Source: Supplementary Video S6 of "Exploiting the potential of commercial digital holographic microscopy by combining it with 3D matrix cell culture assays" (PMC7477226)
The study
The authors test whether a commercial digital holographic microscope (HoloMonitor M4, 20x), mostly used for cells in flat 2D culture, can also image and measure live cells in Matrigel, a gel that mimics extracellular matrix.

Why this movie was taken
It is the 2D view of the wound-healing invasion assay. U2OS cells were grown in a two-chamber insert; removing it left a cell-free gap between two cell sheets, with no scratching. Cells and gap were then covered with a thick layer of 50% Matrigel. A companion assay used a gap without the gel layer. There is no label: colour shows optical thickness calculated from the phase shift of laser light, from black/cyan (thin) through yellow to white (thick); the printed bar runs 0-22 µm. Single panel. Images were taken every 15 min for a stated 72 h; the file has 278 frames, which would be about 69 h. No clock or lateral scale bar is printed; the paper gives the image field as about 500 x 500 µm.

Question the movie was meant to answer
What do cells bordering a Matrigel-covered gap do over time, and what are their shapes and their contacts with neighbours?

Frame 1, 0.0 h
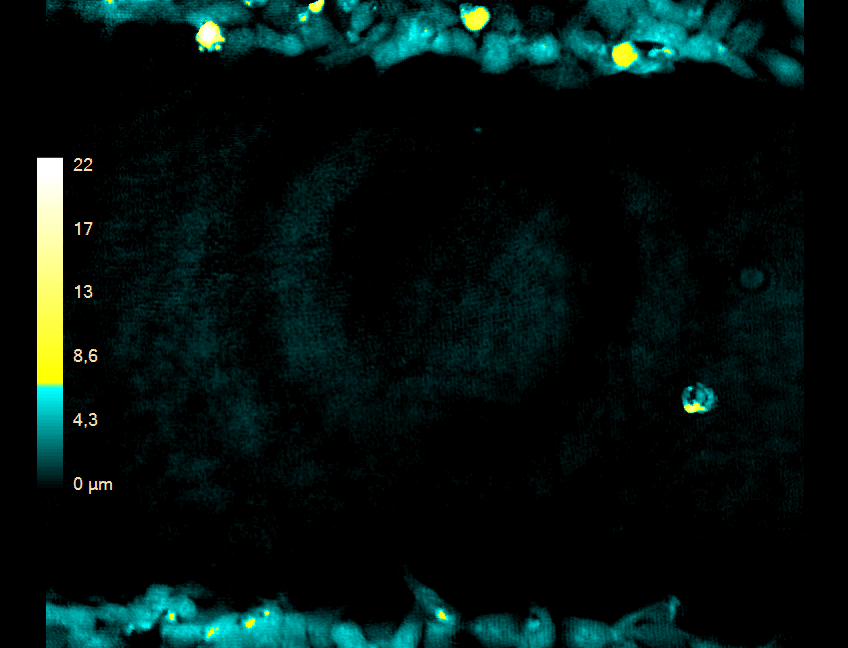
Two sheets of U2OS cells, a human osteosarcoma line, face each other across a bare strip several hundred micrometres wide, the whole under 50% Matrigel, a gel rich in laminin and collagen IV. In other work, cells with a free edge polarise toward open space: Rac-driven actin assembly pushes out a lamellipodium, integrins grip the substrate, and myosin pulls the rear along. U2OS cells are mesenchymal-like and usually hold their neighbours loosely, so they may advance as strands or single cells rather than as an intact sheet. The gel adds ligands but also resistance, so cells must squeeze between gel and dish, push the matrix aside or digest it. The experiment asks which they manage.

At this moment migration has barely begun. The border cells are packed side by side, mostly only a few micrometres in optical thickness, so they are attached and spread. A few on the lower edge already extend tapered protrusions into the gap, probably early leaders. Several rounded, optically thick cells sit along the upper edge; they could be mitotic, poorly attached or dying, and the one with knobs on its surface may be blebbing. A grainy round body alone in the gap is probably a stranded or dead cell. The faint haze there is phase background, not cell material.

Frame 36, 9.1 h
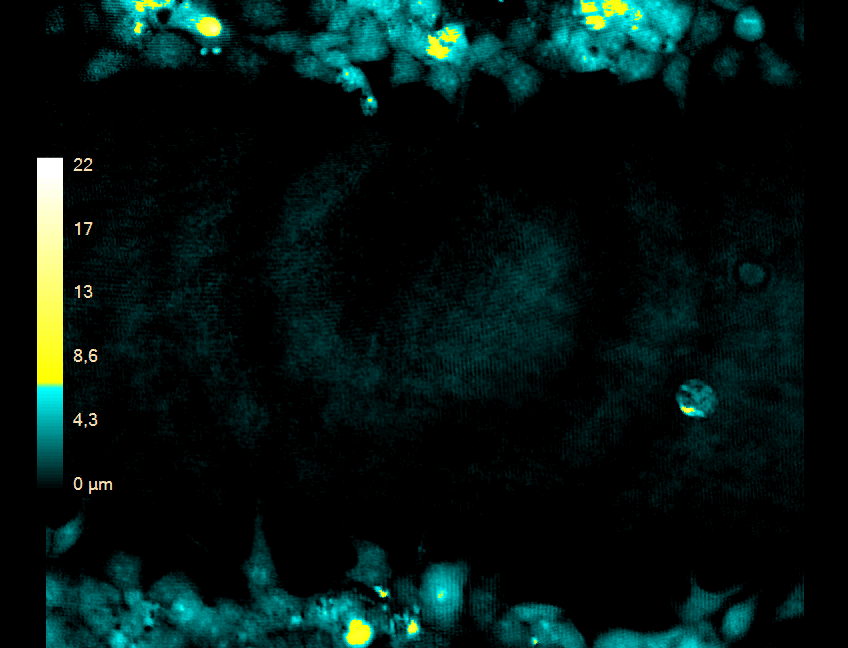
The border cells are probing the gap more than crossing it. On the lower edge, an elongated cell pushes well ahead of its neighbours within about 3 h, but by 3.9 h the spindle no longer stands ahead and a spiked cluster occupies that place. Another cell holds out a thin straight process for hours; as this fades, a broader tapered protrusion rises beside it. Such turnover suggests that Rac-driven extensions often fail to gain lasting grip under the gel, though resistance and weak adhesion cannot be separated here. Both rims gain only tens of micrometres, as separate points rather than a smooth front.

Cells also divide and probably die at the rims. A round lower-rim cell carries a bar, probably a metaphase plate, at 6.3 h and is two bodies by 7.1 h. An upper-rim cell rounds and turns lobed from about 8.1 h, fitting blebbing; by 9.1 h a short stalk tipped by a grainy body reaches out there. One flat cell ahead of the lower sheet rounds at 3.1 h, thickens, and respreads at 7.8-8.3 h. More than 4 h is long for normal mitosis and no daughter is seen, so delayed division or lost adhesion is possible. The stranded body swells by about a fifth without moving, supporting death.

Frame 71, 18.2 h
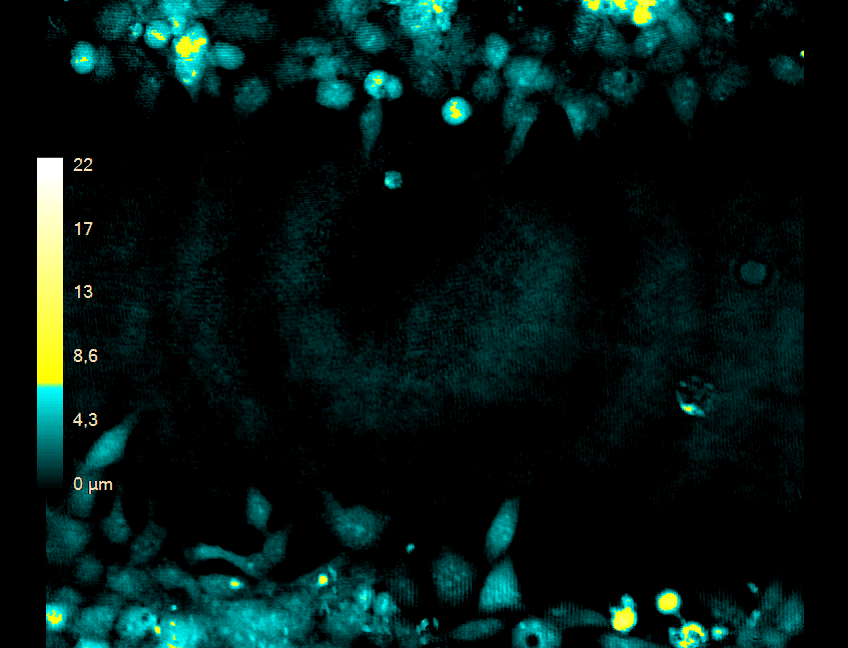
Border cells are now moving as well as probing, and they leave as polarised individuals or short files. The leader at the far end of the lower rim advances about 60 µm, mostly before 12-13 h; it then holds its spindle shape but slows, with other cells behind it. Farther along, a spindle brings its body and rear forward while its tip gains little, as if actomyosin pulls against a gripped tip. It then rounds at 12.5 h, is two bodies by 13.3 h and two end-to-end spindles by 14.0 h; the front daughter still stands ahead at 18.2 h, so division pauses this advance without undoing it. A large round lower-rim cell also splits, by 11.7 h. Another spindle emerges by 16.6 h, touching a triangular cell end to end. Contacts are narrow and changeable, as expected of loosely adherent cells.

The upper sheet loosens into separate cells with tapered leaders. The stalk on its rim carries its grainy tip about 40 µm farther by 10.4 h, roughly 30 µm/h and faster than the leaders; by 10.7 h the tip is left as a separate fragment and the stalk has shortened into a spindle. A cell pushing debris or pinching off a damaged tip would both fit.

The stranded body collapses to a remnant by 11.2 h, strengthening the case for death.

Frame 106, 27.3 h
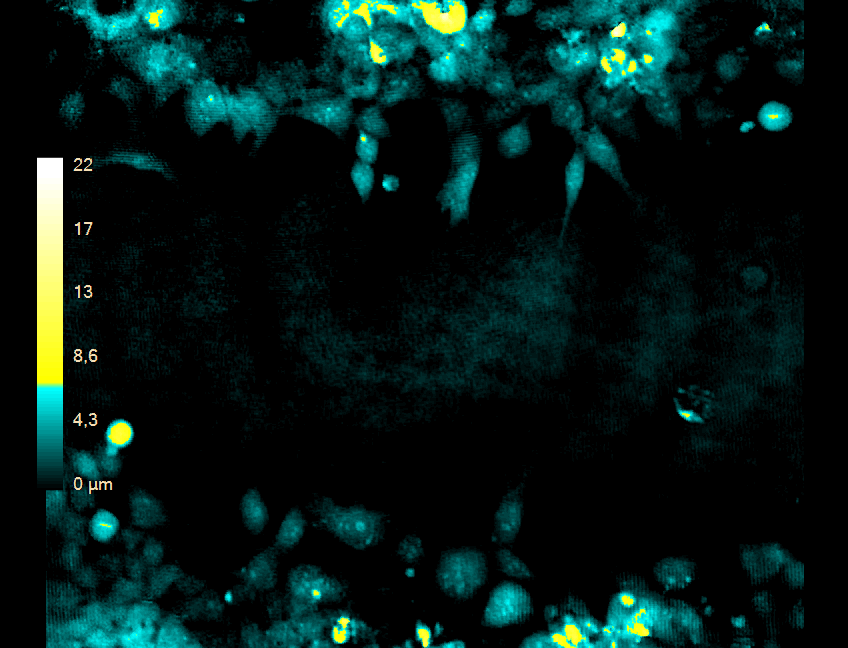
The upper sheet is now doing most of the invading, in files and single leaders, while the lower rim gains little. One spindle advances about 25 µm by 21.3 h, then stalls beside the shed fragment with a follower at its rear; it rounds by 24.7 h and is two stacked bodies from 25.7 h, so it probably divides in place. Nearby, a cell stays round from about 18.2 to 20.5 h and becomes two small bodies at 20.8 h, so rounding of more than 2 h can still end in division. An elongated cell follows from it, and its broad, lobed front gains roughly 45 µm by 27.3 h. Farther along, two leaders diverge from a shared base, one with a long thin tip.

Division competes with migration because mitotic cells usually dismantle many adhesions. At the upper rim a close, thick pair, probably new daughters, appears at 22.9 h and has flattened by 24.2 h. The lower rim's far leader is still a spindle at 24.2 h, rounds by 24.7 h and remains so. Behind it, two barred round cells at 25.2 h are small paired bodies by 25.5 h, and a further rounded neighbour gives way to flatter cells, fitting division. A bar across another rounded cell at 27.3 h may be a metaphase plate.

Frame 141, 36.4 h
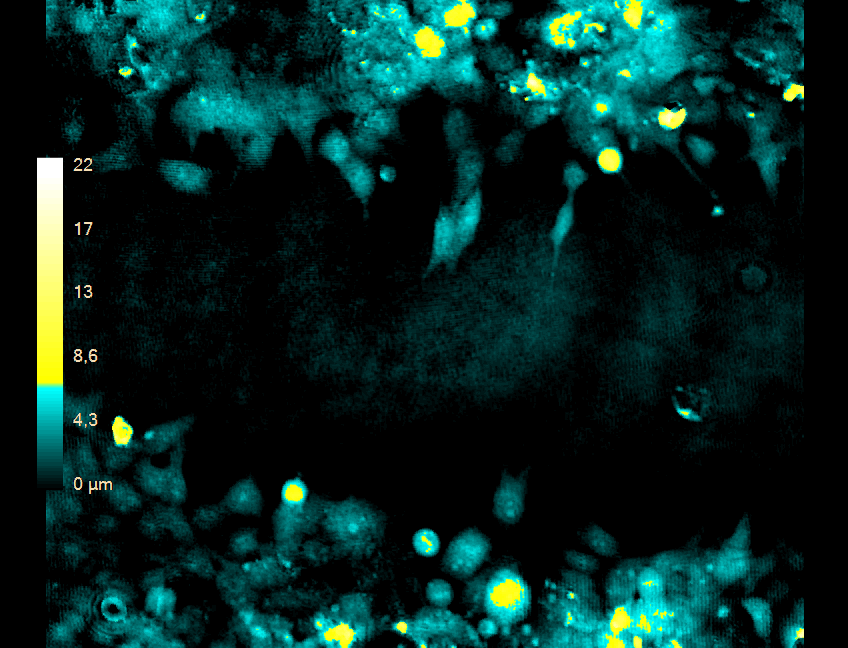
Division now interrupts invasion at the tips of the strands, but does not always end it. The narrow upper leader shortens and thickens by 30.4 h, is rounded with a thread left in front at 31.7 h, and is two bodies by 32.2 h, stacked within about 30° of its old axis. By 33.8 h the front daughter is a spindle again, and its tip ends 20-25 µm beyond its position at 27.3 h. Retraction fibres may have kept the track: in other cultured cells they guide the spindle and respreading daughters (PMC7614879).

Its diverging partner rounds by 29.7 h and stays round at 36.4 h, so mitotic delay, detachment or death is possible. The lower rim's far leader, round since 24.7 h, turns irregular by 33.5 h without clear daughters, which weakens normal division. The cell with the bar splits by 27.8 h, and a neighbour barred at that time is two flattening bodies by 29.1 h, supporting metaphase plates.

The broad-fronted upper leader gains 30-35 µm without rounding; by 36.4 h two bodies lie side by side there, perhaps a follower catching up. A small body moves out from the upper rim from 34.1 h, joined to it by a thin thread by 36.1 h. Lower-rim tips gain little, but the sheet behind them fills in or thickens, and the gap stays open.

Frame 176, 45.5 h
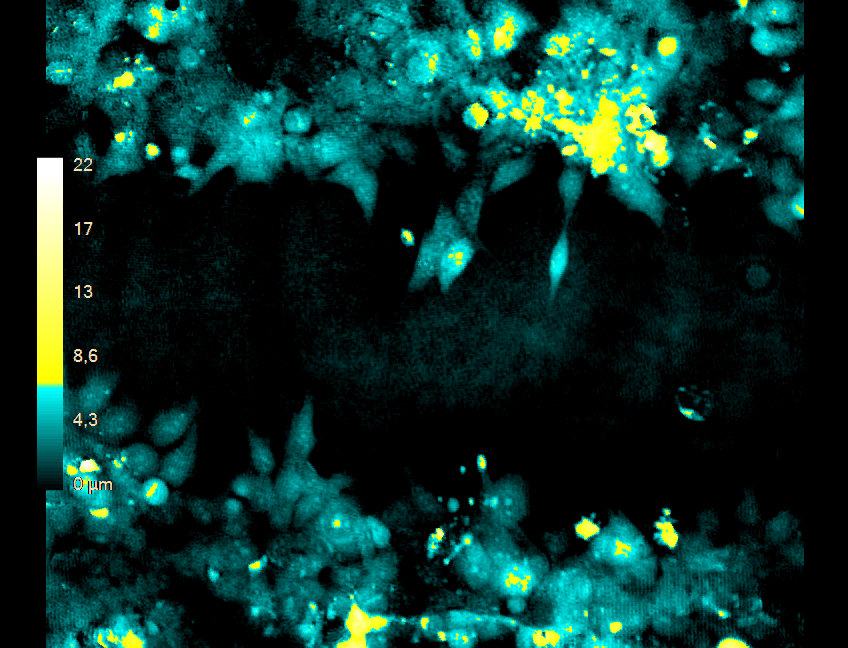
Both rims are now invading while gaining cells by division and losing others to death. Near the middle of the lower rim a round tip cell becomes two bodies by 36.9 h and a tapered leader rises there by 37.2 h; its tip gains about 45-50 µm, mostly by 41 h. A barred round cell beside it is two bodies by 37.9 h and gives a second spindle by 38.7 h. Rapid respreading then slowing suggests traction limits advance, though gel resistance could too.

The upper narrow leader gains only 15-20 µm, still tied to its follower by a thin bridge. Behind the broad front, two barred round cells at 39.5 h are two bodies each at 39.8 h and flat by 40.3 h, so division feeds the file. Where the long-rounded upper partner lay, a tapered cell follows its old thread, probably the same cell respread, making death less likely.

A process from the upper rim meets the old shed fragment at 40.3 h and moves it about 45 µm forward by 41.3 h, leaving it beside the broad front as the thread fades. Debris here is thus apparently carried by cells, and far faster than the leaders move.

A lower-rim cell turns lobed at 39.8 h and scatters into small bodies by 41-42 h, fitting apoptosis; the far leader's irregular remnant also fragments. The thick upper cluster may combine crowding and dying cells, but phase errors could exaggerate its height.

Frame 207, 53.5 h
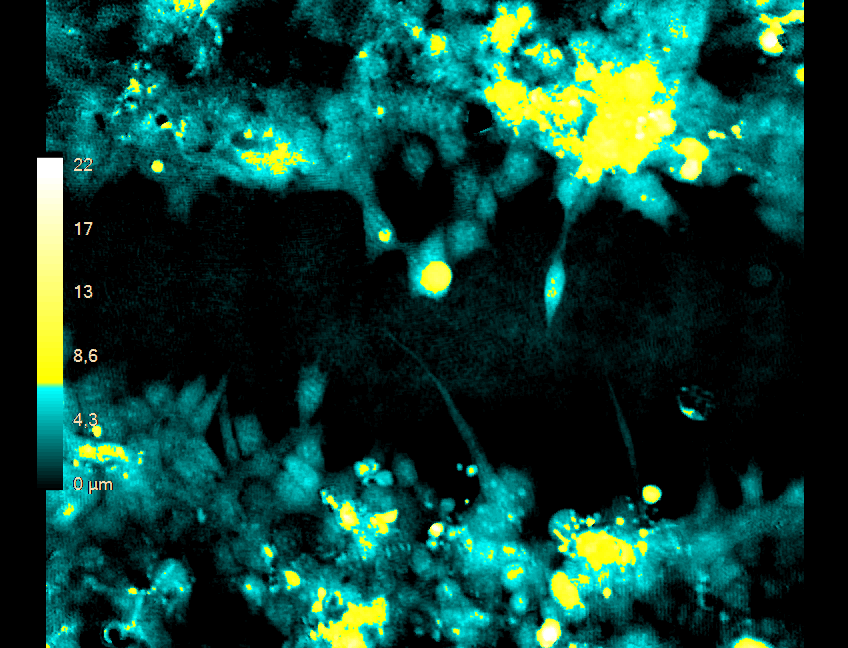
Two lower-rim cells now explore the gap with long, slender extensions instead of moving their bodies into it. Both processes appear by 48.1 h; one lengthens to about 110 µm, its tip gaining roughly 10-15 µm/h, while the other stalls near 65 µm after 50.9 h. Such shafts are usually stiffened by microtubules and actin bundles. A thin tip probably meets less gel resistance than a cell body, so the nucleus may lag. The lower spindle does bring its body forward, drawing out a narrow tail.

An upper-rim leader reaches the small body beside the broad front, which shifts about 20 µm back toward it and ends within its outline by 48.1 h, suggesting capture or engulfment. By then the leader also bridges to the broad-front file. The front cell there thickens and rounds by 48.3 h and remains thick and compact at 53.5 h, long for normal mitosis, so delay or detachment is possible; a flat neighbour keeps the strand anchored. Behind it, a round follower shows a bar at 50.2 h, probably a metaphase plate. The narrow upper leader gains only about 15 µm. Thick clusters expand on both rims, probably through crowding and death; the 52.2 h disruption is a phase failure.

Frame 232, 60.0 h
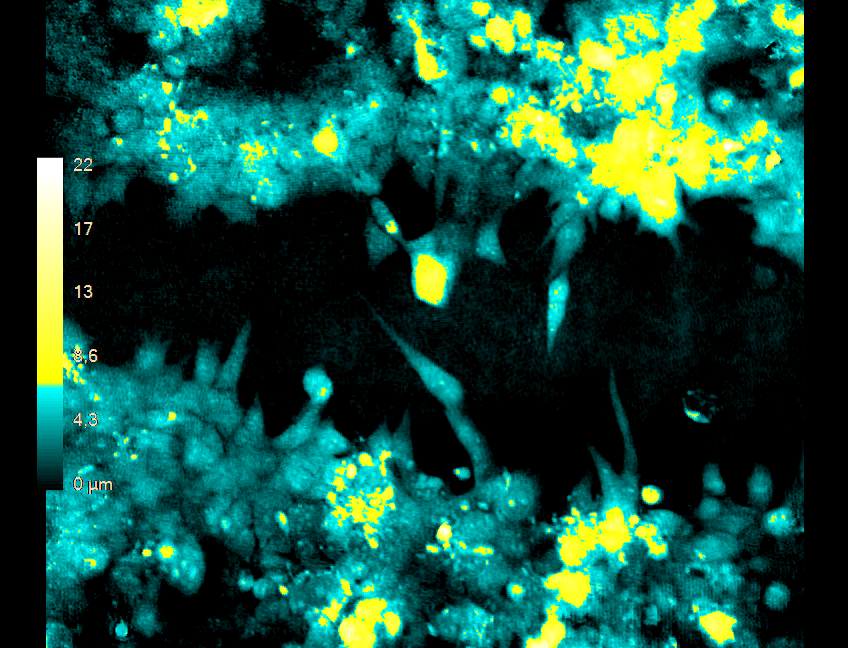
The longer lower-rim process now becomes a route for a cell body. Until 55.6 h the bulk stays at the base; from 56.1 h the shaft thickens, and by 56.7 h a spindle tapered at both ends lies in the gap, attached to the base by a point. By 58.2 h its swelling, probably the nuclear region, is about 65 µm beyond the old base, while over the whole interval the tip gains only about 25 µm. So the nucleus lagged but could pass under the gel, probably pulled by actomyosin against a gripped tip. The base holds a separate cell: it rounds and thickens at 56.7-57.0 h, looks double at 57.2 h, perhaps dividing, and from 58.2 h a second body enters the shaft behind the first. The other process mainly thickens.

Rounding is often brief and ends in division. The narrow upper leader is round at 57.7-58.0 h and two bodies at 58.2 h; the front one is a spindle again by 60.0 h. The leader carrying the captured body rounds with a bar at 58.7 h and is two bodies at 59.0 h; by 60.0 h one is a spindle holding the dense spot and the other is probably the flat cell beside it. A barred follower behind the thick broad-front cell is two bodies by 56.1 h. By contrast, the thick cell itself becomes angular from 56.7 h without lasting daughters, though a second thick lump shows at 58.5-59.0 h, making mitotic failure or stress likelier.

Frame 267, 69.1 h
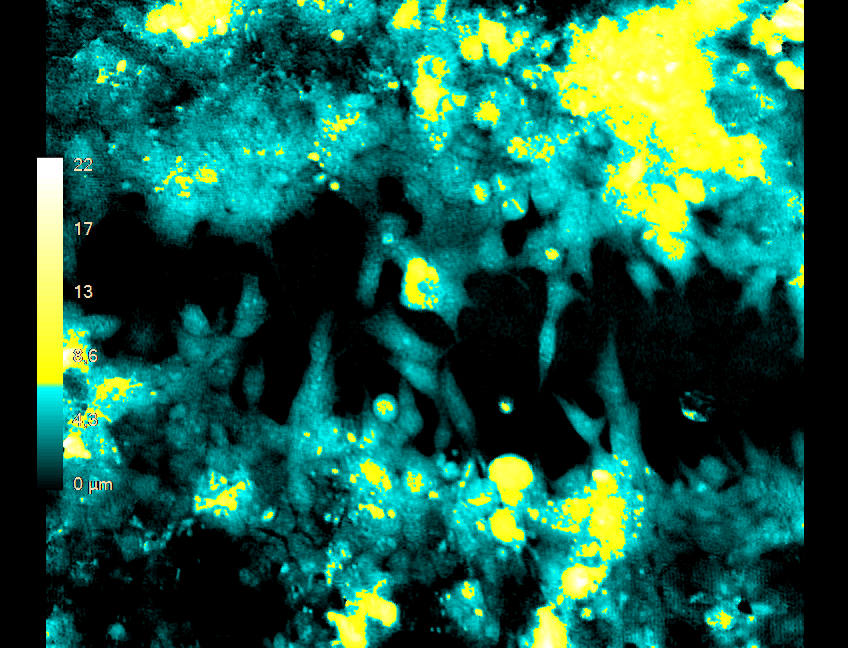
The two invading fronts are now meeting as narrow strands. The longest lower-rim leader comes up to a pointed upper-rim cell by 61.6-63.2 h, then hardly advances; its thin tip becomes a broad, blunt front, and by 69.1 h a fine link appears to join it to the upper strand beside the thick cell. Stalling at a neighbour fits contact inhibition of locomotion, though gel resistance could also hold it. The swelling behind separates into its own cell without visible rounding, which favours a follower.

The second slender process extends about 35 µm by 61.6 h, loses about 50 µm between 62.4 and 63.2 h, then returns as a thick, body-filled cell, so probing probably preceded committed traction. A round-headed cell nearby respreads and gains about 40 µm, half by 61.6 h. The narrow upper leader gains 15-20 µm; its follower rounds with a bar at 61.3-61.6 h, briefly breaking the contact, and a cell relinks the file by 62.1 h.

A lower-rim process carries a dense, grainy body about 45 µm into the gap from 64.7 to 66.3 h, then leaves it there and withdraws by 66.8 h, again suggesting that cells move debris.

A barred round cell at 67.8-68.1 h is two bodies at 68.4 h and respread by 68.9 h, so it divides. The thick broad-front cell stays put and turns patchy without daughters, further favouring mitotic failure or decline. Most of the gap remains open.

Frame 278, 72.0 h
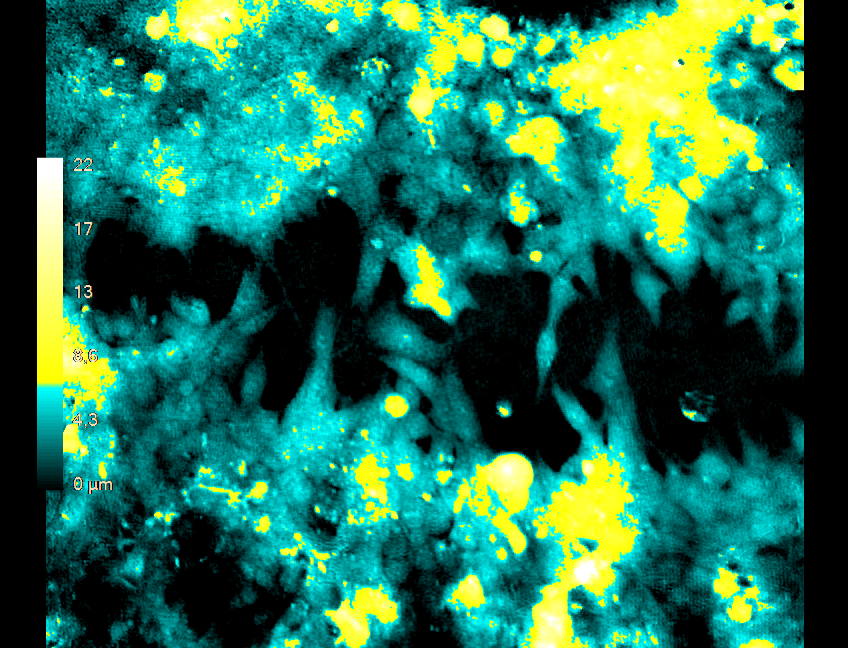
Border cells on the lower rim are dividing and quickly rejoining the sheet. A cell at the rim's far end rounds by 69.7 h with a central bar, becomes two bodies by 70.7 h and is flattening by 71.5 h; its neighbour rounds alongside. This sequence supports reading such bars as metaphase plates. Another round cell farther along only thickens for 3 h, so delay or detachment is likelier there. The thick broad-front cell turns lobed, then narrow and irregular without stable daughters, fitting decline.

Opposing cells come closer: a pointed lower-rim cell now appears to touch the upper sheet near the dividing pair, and a new protrusion extends beside it. The narrow upper leader and the lower spindle opposite end about 10-15 µm apart. Upper-rim cells beyond them send tapered fronts 15-25 µm forward, while the long lower leader stalls.

At the end, the gap is bridged by strands with narrow contacts but not closed, consistent with loosely attached mesenchymal invasion, probably slowed by gel, division and death.

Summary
U2OS border cells invade the gel-covered gap by polarising, probably through actin-driven protrusion, integrin grip and myosin-driven pulling, while division replenishes both sheets and leaders and death removes some cells. At 0 h, two packed sheets face a strip roughly 350 µm wide. Early protrusions turn over with little gain (to 9.1 h). By 18.2 h, spindle-shaped leaders move out singly or in short files, and the upper rim leads from about 21 h. Leaders round and divide from 12.5 h onward; daughters often resume invading within an hour or two, while other cells stay round for hours. Cells fragment at 39.8-42 h, fitting apoptosis. Slender processes explore the gap from 48 h, and one cell body has followed by 56.7 h. Opposing cells approach or link from 61 h, and by 72.0 h strands divide the remaining gap into open pockets. Both sheets become thicker, probably through crowding and death, although phase errors could exaggerate this. What limits speed, gel resistance or poor traction, remains unresolved.

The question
Border cells migrate into the gap, divide there and partly bridge it, so the movie answers the question partly. Their shapes are clear: packed at 0 h, then spindle, triangular or broad-fronted, some with long thin processes (18.2, 45.5 and 60.0 h). Leaders contact followers through narrow end-to-end or side-to-side links that form and break, while cells behind stay crowded; by 72.0 h, strands from opposite rims appear to touch. This fits loose, mesenchymal-like collective invasion. In the companion gel-free movie, broad, mostly compact cells fill the strip within its 103 frames, whereas here coverage barely rises over the same number of frames. This fits slowing by the gel, if both were sampled alike; it is one field each, with different starting sheets. Without a junction marker, contact cannot be distinguished from overlap, and a 2D phase view cannot show whether cells enter the gel or crawl beneath it.

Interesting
1. Cell bodies can lag behind slender processes. One process reached about 110 µm by 53.5 h, before a body moved into it at 56.1-56.7 h. The nucleus may limit passage under gel. I am moderately sure of the lag, less of the cause. Label nuclei and actin, and vary gel stiffness or nuclear lamin A.

2. A dividing leader may keep its direction. The narrow upper leader rounds, leaves a thread ahead and is two bodies at 32.2 h; the front daughter extends again along the old track, then itself divides at 58.2 h, 26 h later, and again a spindle leads. Retraction fibres could preserve this track, as in other cultured cells (PMC7614879). Confidence is high in the divisions, low in the mechanism. Track histone and membrane labels, and cut the fibres by laser.

3. Cells seem to move debris. Grainy bodies ride out at the tips of thin stalks at roughly 30 µm/h at 9.1-10.4, 40.3-41.3 and 64.7-66.3 h, and are then left behind. One is later taken into a leader's outline by 48.1 h, and a dense spot stays in a probable daughter at 60.0 h. This could be engulfment or pinching off of damaged tips, although overlap is possible. Confidence is high in the movement, low in engulfment. Test with pH-sensitive labelled debris, confocal imaging and phagocytosis inhibitors.

